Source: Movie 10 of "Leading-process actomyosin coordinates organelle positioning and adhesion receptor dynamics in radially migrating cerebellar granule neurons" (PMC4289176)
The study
The authors culture cerebellar granule neurons from 7-day-old mice with glia, make them express fluorescent markers, and film organelles and cell contacts by spinning-disk confocal microscopy. They use drugs to test what actin and myosin II do in these cells.

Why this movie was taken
It belongs to a set on organelle movement in neurons that are not migrating. According to the caption, green is GalNAcT2-YFP (Golgi apparatus) and red is H2B-mCherry (nucleus). The drug is 5 µM jasplakinolide, which hyperstabilizes actin filaments. Cells were filmed for 5 min before the drug and in further 5-min recordings every 10 min for an hour after it. The caption describes two panels (left before, right at 60 min), but this file shows one, so it is unsure whether it is before or after the drug. The match rests on the file number; similar movies in the set label the primary cilium green instead, so the green marker is not fully certain. Frames are about 15 s apart, for about 5 min. Scale bar 10 µm.

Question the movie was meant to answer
How does the green-labelled organelle move in a non-migrating neuron, and does jasplakinolide affect this?

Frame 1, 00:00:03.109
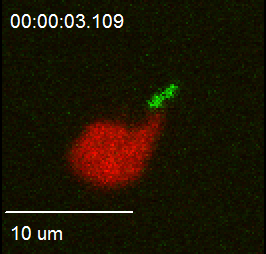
A cerebellar granule neuron has a small soma almost filled by its nucleus, with the Golgi usually gathered around the centrosome on one side. When these neurons migrate, centrosome and Golgi first enter the swollen base of the leading process and the nucleus follows, the two-stroke cycle (PMC5331215). Microtubules with dynein can pull on the organelles, while actin filaments and myosin II supply contractile force and anchorage. Jasplakinolide locks actin filaments against disassembly, so it tests whether organelle movement needs actin turnover, here in a cell that is not migrating.

At this moment the cell is strongly polarized. The H2B-labelled nucleus, about 6 µm across, is drawn out on one side into a tapering beak about 3 µm long, and the GalNAcT2-labelled organelle lies just beyond its tip. That alignment would fit a nucleus pulled toward the centrosome–Golgi region or squeezed into the base of a process, but one frame cannot show force, and neither plasma membrane nor process is labelled. The organelle is a compact rod about 3 µm long, within roughly 15–20° of the beak's direction. A rod with no haze of label around it suits a small Golgi extending into a process; in this study's primary-cilium recordings the marker gives a rounder spot and also faintly outlines the soma and processes. Nothing here tells whether the actin is already stabilized; the coming frames can show only whether the organelle moves relative to the nucleus.

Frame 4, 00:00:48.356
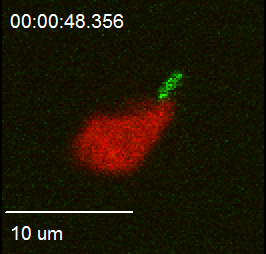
The nucleus is being remodelled and lengthened toward the Golgi end of the cell. Over 45 s the concave notch between the H2B-labelled nuclear body and its beak becomes shallower, so the rounded nucleus with a narrow beak becomes a cone tapering toward the GalNAcT2-labelled organelle. The front advances about 1.4 µm while the rear follows by only about 0.75 µm, so the nucleus gains roughly 0.6 µm in length and its middle narrows. Drift cannot produce this difference. More of the nucleus is probably being drawn or squeezed toward the process, through microtubule–dynein pulling or actomyosin pressure, though a nucleus turning through the confocal plane could look similar.

The organelle stays compact just beyond the beak tip and swings by roughly 15°, so it is not rigidly fixed in orientation. It advances about 1 µm, neither running ahead nor falling back from the nuclear front by more than a few tenths of a micrometre. Organelle, front and rear all take the same backward step of about 0.4–0.5 µm midway, which is more likely a shift of the field than a reversal by the cell. With nothing fixed to compare against, the shared part of the advance cannot yet be called true migration.

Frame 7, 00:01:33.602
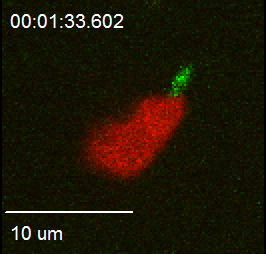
The nucleus keeps redistributing its bulk toward the Golgi end. Its front, a narrow cone at the start of the interval, broadens step by step into a blunt lobe about 3 µm wide, while the rear body slims by about 0.5 µm. The front again gains on the rear, adding roughly 0.35 µm of length, and the H2B-labelled nucleus is now an elongated bean with a shallow indentation on one flank. A soft nucleus pressed or pulled into a process base would deform this way, probably through actomyosin behind or around it or microtubule–dynein pull ahead, but a nucleus rolling through the confocal plane remains possible.

For the first 30 s the nucleus and the GalNAcT2-labelled organelle advance about 0.8 µm together along the nuclear long axis, as movement into a process would. In the last 15 s they slip back together by about 0.4 µm along one direction of the field only. A faint separate object enters the edge of the field at the same moment, so this slip is movement of the stage or dish rather than of the cell, and it makes the net path look partly sideways. The organelle stays about the same length and tilts by less than 10°, with its base still at the nuclear front. It has made no independent excursion, so positional coupling persists; whether actin turnover affects it cannot be judged here.

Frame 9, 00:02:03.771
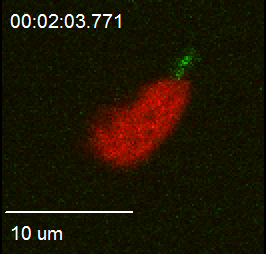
The nucleus and the Golgi end of the cell advance together, and the nucleus then lengthens again. Over the first 15 s the H2B-labelled front and rear both move by about 0.3–0.4 µm toward the organelle's side, with no change in length. Over the next 15 s the front advances about 0.75 µm and the rear only about 0.4 µm, so the nucleus stretches by roughly 0.3 µm. The shared part could be movement of the cell or of the stage, but the unequal part cannot be stage drift. It would fit a pull at the Golgi-facing end, perhaps by microtubules and dynein, or pressure on the flanks, although a change of tilt could produce it too. The rear flank beside the indentation fades, so part of the nucleus is probably rolling out of the confocal plane.

The GalNAcT2-labelled organelle roughly matches the front's displacement, keeping its base at the nuclear tip and its orientation nearly constant, so the coupling survives the deformation. It loses about 40% of its signal in 30 s and looks thinner. That is too fast for steady bleaching alone, so it has probably moved partly out of focus; nothing suggests that the Golgi is breaking up.

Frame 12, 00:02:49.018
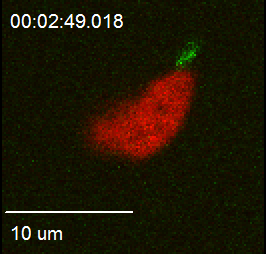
The nucleus bends markedly while it and the Golgi continue to edge forward. The front gains about 0.65 µm along the long axis and the rear about 0.35 µm, so the nucleus is some 0.3 µm longer. In the first 15 s nucleus and organelle slip back together along one direction of the field, by about 0.5 and 0.3 µm, then recover by about 0.8 µm. A faint separate object appears at the field edge during the slip and leaves with the recovery, so this reversal belongs to the stage or dish; it says nothing against a sustained pull on the nucleus.

The change in shape cannot be drift. The curvature of the nuclear midline roughly doubles or more as the rear underside draws in, leaving a bent bean with a narrower, dimmer tail that points away from the line of the front. The front may be drawn toward the process while the rear is held or squeezed, probably by actomyosin, though the blurred tail could also be tilting out of focus.

The GalNAcT2-labelled organelle stays within a few tenths of a micrometre of the nuclear tip and keeps its length and width. Its signal partly recovers, by up to a third, so some of the earlier dimming was defocus, since bleaching cannot reverse; it does not return to its earlier brightness.

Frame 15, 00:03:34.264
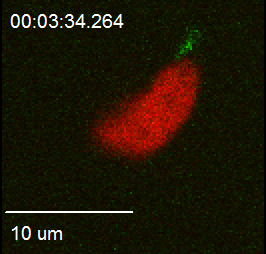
The nucleus holds its new length while it and the Golgi move forward about 0.6 µm. In the first 15 s the front edges forward; nucleus and organelle then slip back and jump forward by about 0.8 µm. The slip is again along one direction of the field and brings the faint object back to the field edge, so it is best read as stage movement. The nuclear rear slips further than the front, stretching the nucleus by about 0.25 µm, but most of this is lost in the next 15 s. Over the whole interval the length changes by no more than 0.1–0.2 µm, so the earlier lengthening has largely paused.

The tail of the H2B-labelled nucleus shortens slightly and merges into a fuller, smoother rear, although the nucleus as a whole stays bent. Part of the underside retraction noted earlier has therefore reversed, so it was probably tilt or elastic bending rather than lasting constriction.

The GalNAcT2-labelled organelle follows the nuclear front both ways, keeping its gap and orientation nearly constant. It dims again, probably through defocus or bleaching. The coupling persists without independent Golgi movement, but without an identified drug state this does not show whether actin turnover matters.

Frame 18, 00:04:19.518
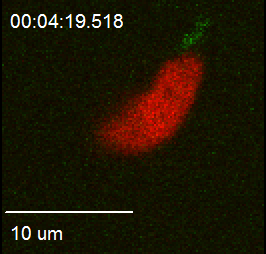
The nucleus starts to lengthen toward the Golgi again. Its front advances about 0.55–0.6 µm over the interval while the rear follows by only about 0.25 µm, adding roughly 0.3 µm of length, and the H2B-labelled nucleus becomes slimmer by about the same amount. Drift cannot cause this. Sideways squeezing, perhaps by actomyosin, or a pull at the front would fit, but the rear also dims, so renewed tilt of the tail out of focus may contribute. The indented flank persists.

The back-and-forth movement continues on top of this. Nucleus and organelle barely move for 15 s, slip back together by about 0.5 µm, then jump forward by 0.8 µm or more. As before, the slip runs along one direction of the field and coincides with the faint object at its edge, so stage movement explains it better than rocking of the cell or motor-driven reversal.

The GalNAcT2-labelled organelle advances about 0.9 µm and ends slightly farther from the nuclear tip, by perhaps 0.2–0.3 µm, with a tilt of about 5°. Its faint base makes this gap uncertain, so it suggests a little slack in the linkage at most, not independent Golgi movement.

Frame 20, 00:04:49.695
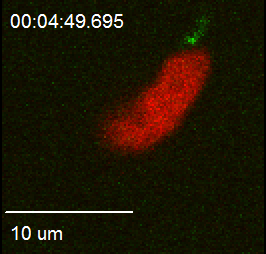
The nucleus makes its fastest late stretch toward the Golgi, gaining about 0.45 µm in 30 s: the front advances about 0.7 µm and the rear about 0.25 µm. On top of this comes another shared slip and return, roughly 0.5 µm for the nucleus and 0.8–0.9 µm for the dim organelle. It again brings the faint object to the field edge, which marks it as mostly stage movement. The organelle falls back slightly more than the nuclear front, closing the gap before it reopens, so the earlier hint of slack was not the start of a separation.

The bend eases as the nucleus lengthens: the curvature of the H2B-labelled midline falls by roughly a third, and the front ends blunt and squared, so the bent bean partly straightens. The soft nucleus may be relaxing from bending or being pulled or pressed into the process base, although rolling through focus is still possible.

The GalNAcT2 signal concentrates into a brighter spot at the nuclear end while the outer part stays dim. This is clear only in the last frame, so it may be a brief focus effect as easily as local Golgi rearrangement. After nearly 5 min the organelle remains beside the nuclear front, but without a known drug state or paired recording, jasplakinolide's effect cannot be inferred.

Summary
In granule neurons, microtubule motors and actomyosin position the Golgi beside the nucleus, and the nucleus is soft enough to deform. At 0:03 the H2B-labelled nucleus had a round body with a narrow beak pointing at the compact GalNAcT2-labelled organelle. By 1:34 the beak had broadened into a blunt lobe. By 2:49 the nucleus was a bent bean, and by 4:50 it was longer (about 8 to 10–11 µm), slimmer and partly straightened. The lengthening was gradual, with a pause between about 2:49 and 3:34.

Two movements are superimposed. The repeated slips of about 0.5 µm are shared by organelle, nuclear front and rear, run along one direction of the field, and coincide each time with a faint separate object entering at the field edge. They are therefore almost certainly stage movement. Beneath them, the organelle advanced about 5.5 µm and the nuclear front nearly 6 µm toward the Golgi side, while the rear moved about 3.5 µm. Uniform drift could explain part of the shared advance, but not the gain of roughly 2.4 µm in length. Pulling at the front or squeezing behind probably contributed. The area of the nucleus in focus also grew by about 15–20%, so some tilt or rolling through the focal plane took part. The organelle stayed within roughly 1 µm of the nuclear front throughout.

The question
The movie answers the question partly. The organelle moves with the nuclear front: it advances about 5.5 µm in 4 min 47 s and turns by roughly 15–20°, mostly before 1:34. Relative to the nuclear front it makes no clear independent excursion, as the frames at 0:03, 1:34, 2:49, 3:34 and 4:50 show. This differs from the study's control recording of a stationary neuron, where the Golgi shifts by about 60° around a nearly still, round nucleus. The faint object at the field edge does not share most of the advance, which favours real cell movement, but it is unidentified and could itself move.

The effect of jasplakinolide is not answered, because this is one cell, one recording and an unknown drug state. In the study's paired cilium recording, organelle and nucleus move about 2.6 µm before the drug, with the nucleus lengthening, and less than 0.5 µm after it. This movie looks more like the earlier state, but one pair of recordings cannot decide. The marker is very probably Golgi: it is a rod without the faint soma and process outline seen with the cilium label.

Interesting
1. The supposedly non-migrating cell shows net nuclear-front and organelle displacement of over 1 µm/min. This could be nucleokinesis or local repositioning within the soma. I am confident of the displacement in the image and moderately confident that much of it belongs to the cell. Membrane labelling and immobile beads would separate cell movement from drift.

2. The nuclear beak beside the organelle broadens into the leading lobe by 1:34. The nucleus may push a narrow protrusion into a process base before its bulk follows. My confidence is moderate, because rotation could mimic this. Fast z-stacks with lamin and membrane markers, plus dynein, LINC-complex or myosin II inhibition, would test it. In granule cells, loss of the LINC protein Nesprin-2 slows nuclear migration and weakens nucleus–centrosome coupling (PMC11310688).

3. The organelle keeps its place at the nuclear front while the nucleus deforms, yet its signal falls to about 40% of the start and ends concentrated near the nucleus. The steady gap suggests a centrosomal or cytoskeletal tether (moderate confidence). Golgi in the sister recordings dim to only about 60% over a similar time, and the loss here partly reverses, so defocus probably adds to bleaching (low confidence in Golgi reorganization). Centrosome co-labelling, z-stacks and laser cutting between the organelles would test both.

